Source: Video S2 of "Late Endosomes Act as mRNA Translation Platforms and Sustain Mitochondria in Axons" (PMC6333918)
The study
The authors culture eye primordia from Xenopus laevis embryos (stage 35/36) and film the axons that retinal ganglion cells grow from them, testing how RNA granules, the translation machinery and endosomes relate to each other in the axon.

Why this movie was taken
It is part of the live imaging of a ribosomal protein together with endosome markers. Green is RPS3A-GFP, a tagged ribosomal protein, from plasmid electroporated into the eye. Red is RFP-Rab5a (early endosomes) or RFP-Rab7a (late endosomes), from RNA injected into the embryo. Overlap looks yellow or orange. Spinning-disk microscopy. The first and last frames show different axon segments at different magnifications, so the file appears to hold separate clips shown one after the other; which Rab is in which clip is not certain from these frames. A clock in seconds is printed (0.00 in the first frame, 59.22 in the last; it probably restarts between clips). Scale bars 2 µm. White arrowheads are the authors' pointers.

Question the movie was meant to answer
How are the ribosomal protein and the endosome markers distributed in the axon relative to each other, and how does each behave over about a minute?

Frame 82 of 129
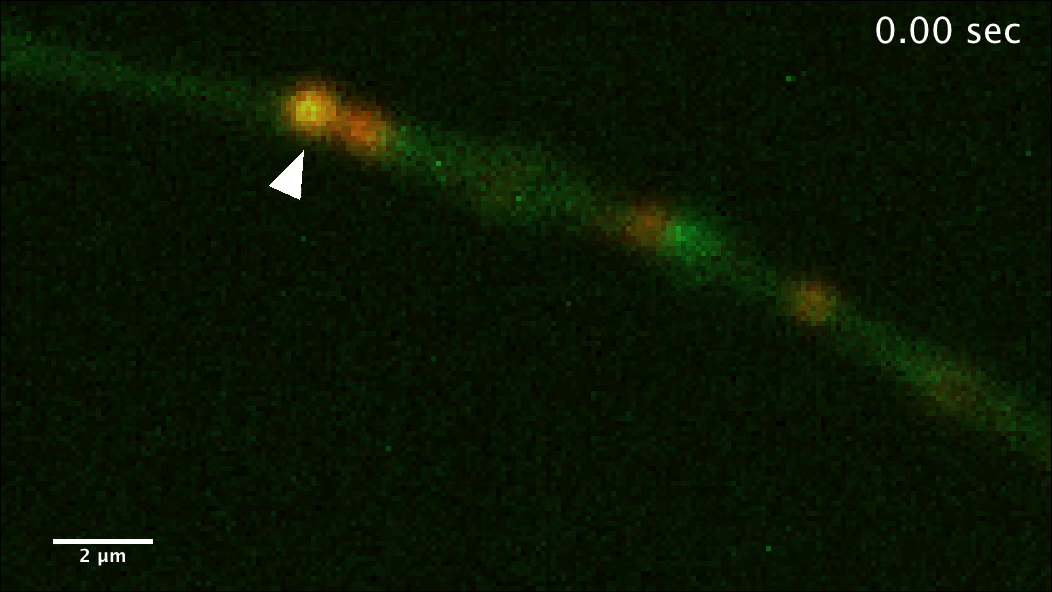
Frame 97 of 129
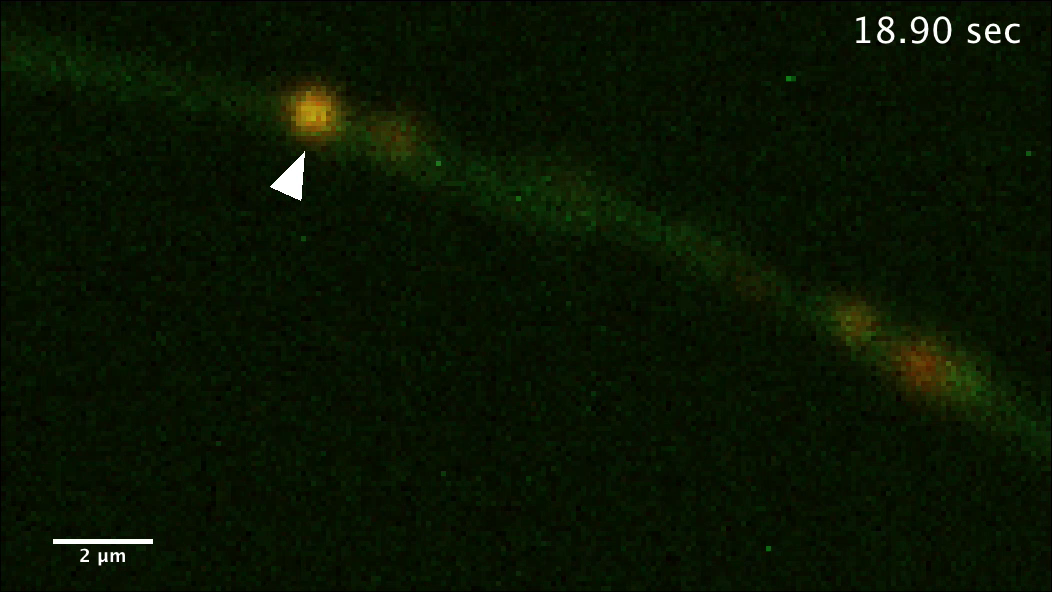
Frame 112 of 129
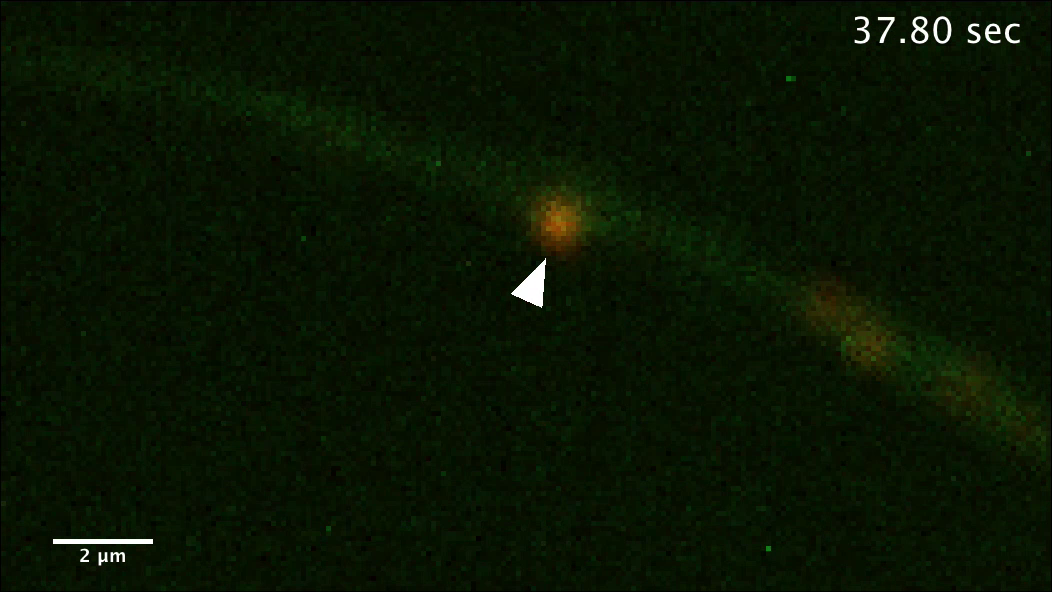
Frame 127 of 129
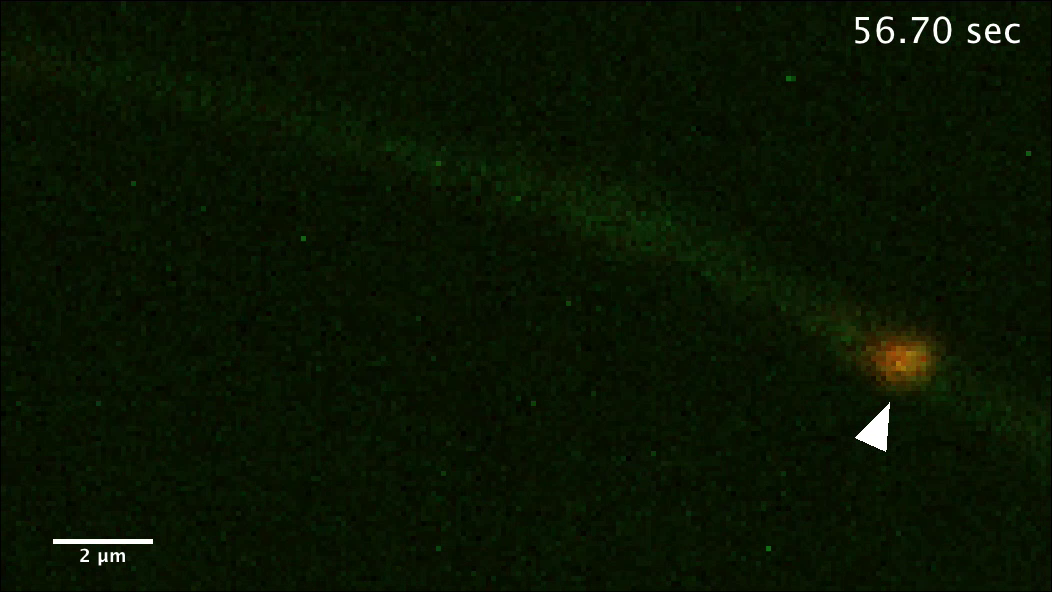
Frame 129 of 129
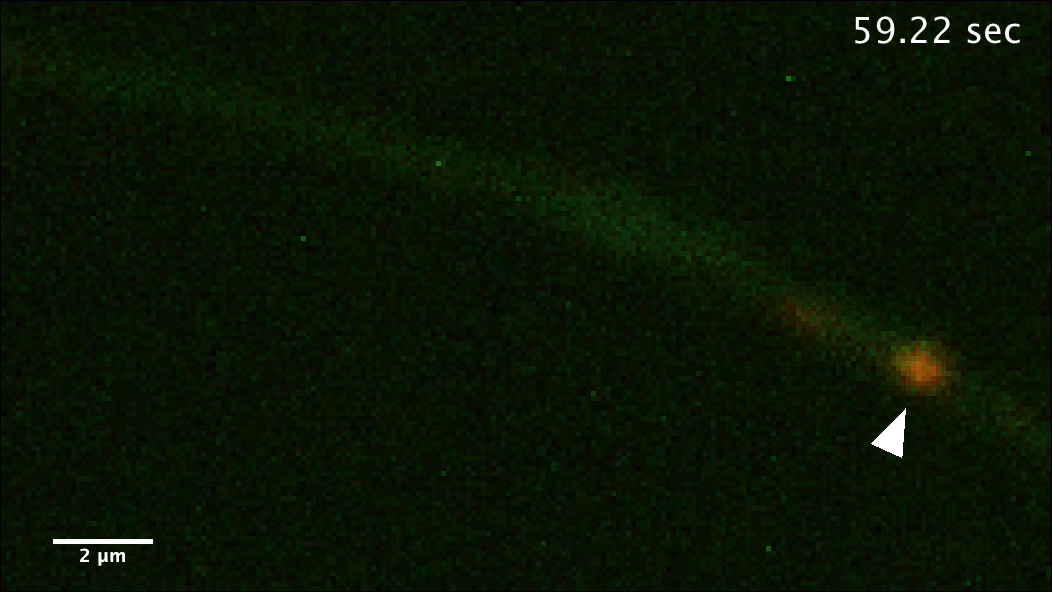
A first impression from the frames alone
Several late endosomes pause at the same short stretch of axon at different times. A Rab7a compartment sits at nearly the same place just past the small stationary compartment at about 10, 18 to 19 and 26 s. The marked endosome, after its last fast run, then brakes and nearly parks within a few tenths of a micrometre of that place from about 50 to 59 s. The stationary compartment itself holds its position for about 35 s. Repeated stopping at one site suggests a local docking or trapping feature in the axon rather than chance stalls. In other axons, mitochondria, ER contacts, microtubule ends or actin patches can stop cargo. What stops it here is a guess.

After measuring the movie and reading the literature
Repeated endosome stops are mostly one lingering endosome
Three of the four stops reported at one point in a nerve fibre are best read as a single endosome jittering beside a parked neighbour, and the one later stop by another endosome is too little to show a docking site.

What stops the endosomes cannot be tested here: the clip has no label for mitochondria, ER or microtubules. The clustering test that could be run did not support a shared site for the three tracks the claim rests on (p 0.20-0.89).

Late endosomes in axons run, stall and jitter. If different ones kept stopping at one point, it would deserve a search for a trap. The reader saw stops at about 10, 18, 26 and 50-59 s.

Tracking the red channel along the straightened axon shows that 3 of those 4 are samples of one continuous presence. A compartment is there in 18 of 18 frames from 87 to 104, moving within 18.2-20.7 µm, back against the resident and forward again, and it is gone by frame 105. At its first 1 µm step the only other candidate is much fainter; at a second step it brightens, so a merger or exchange stays possible. This is close to the reader's own refuter.

The fourth stop is real: the marked endosome holds 18.7-19.6 µm from frame 122 to the end. Its other five pauses lie elsewhere. The axon swelling shifts about 1.8 µm, and the parked endosome creeps at nearly the swelling's speed. In that frame it rests at 17.63 µm, about 1.9 µm from the companion's mean, and inside the range of the resident, which left at frame 116. That is one event, found after the fact, and no closer than chance allows (p=0.34).

Several results speak against my reading. A faint peak sits at 19.3-19.5 µm in frames 106-109, where the companion had been. Including it gives p about 0.03 in a 2.5 µm window, raw or corrected; dropping the resident gives 0.03-0.05 in narrow windows, raw only. Both choices were made after seeing the data. Identity at one step and the swelling as ruler are inferences, and drift is interpolated from about frame 105 to 119. A local trap therefore keeps about 0.25.

The "stationary" compartment also moved 1.6 µm before leaving. In other clips endosomes gather beside residents, but by eye no vacated place is reused.

Fig. 2C appears to plot this clip, with right labelled retrograde, so "distal" is probably reversed. The paper reports mostly static or oscillatory motion and late endosomes pausing on mitochondria. The nearest paper I opened maps recurrent stops of synaptic vesicle precursors to microtubule ends, requiring five pausing and ten traversing vesicles per site; stalling by stationary organelles is also known.

Best reading, for this one axon: a resident, a jittering companion, then an independent stop. Long drift-corrected recordings with mitochondria labelled would decide.

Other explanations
1. Local trap (mitochondrion, microtubule end, ER contact): about 0.25. For: the clustering that appears when the faint peak is included (p about 0.03, post hoc); the marked endosome parks (frame 122) within the drift-corrected range of the resident that left at frame 116 (1 event); the paper shows late endosomes pausing on mitochondria. Against: marked endosome and resident alone show no unusual coincidence (closest halts 0.39 µm, p=0.34 corrected); no label for any trap.
2. Obstruction by a stationary organelle: fits the companion, which touches the resident; compatible with the best explanation. For the marked endosome the labelled obstacle had gone; an unlabelled one is not excluded.
3. Separate endosomes visiting at 10, 18 and 26 s: about 0.1. Against: no empty frame in 87-104. For: brightening at 97-98.
4. Artefact: under 0.02. Frame means are stable and the clock regular; sequential-channel offset does not affect red-only tracks.

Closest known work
Nearest: PMC7873188 (opened), C. elegans synaptic vesicle precursors stopping recurrently at fixed positions identified as microtubule ends; a site needs at least 5 pausing and 10 traversing vesicles, and places with stalled vesicles are set aside. Same idea, different cargo; this clip has 2, perhaps 3, non-resident compartments.
- PMC6333918 (source, opened): same clip as kymograph; pausing on mitochondria shown with co-label; no repeat-site map.
- PMC6823667 (review, opened): stationary cargo, mitochondria and actin-rich regions stall passing organelles; the primary papers it cites (PMC4695265, PMC13083050) were tried and are not in the open collection.
- PMC9008462 (opened): BDNF endosomes run, pause and go back and forth in axons; other cargo.
- PMC10645962 (opened): cargo jams at cytoskeletal intersections; not these axons.
Left as new: nothing established.

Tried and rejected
- Three separate early visits: rejected as best reading; peak present in 18 of 18 frames.
- Marked endosome at the companion's spot: true raw, about 1.9 µm from its mean after correction.
- Clustering of halts: absent for the three named tracks; appears only when a faint peak found afterwards is added or the resident dropped. Not resolved.
- Occupancy map: high at 17-20 µm but dominated by residents, with a second maximum at 4-7 from one endosome.
- Artefact: not found.
- Cause of stopping: not testable, no mitochondrial, ER or microtubule label in this clip.

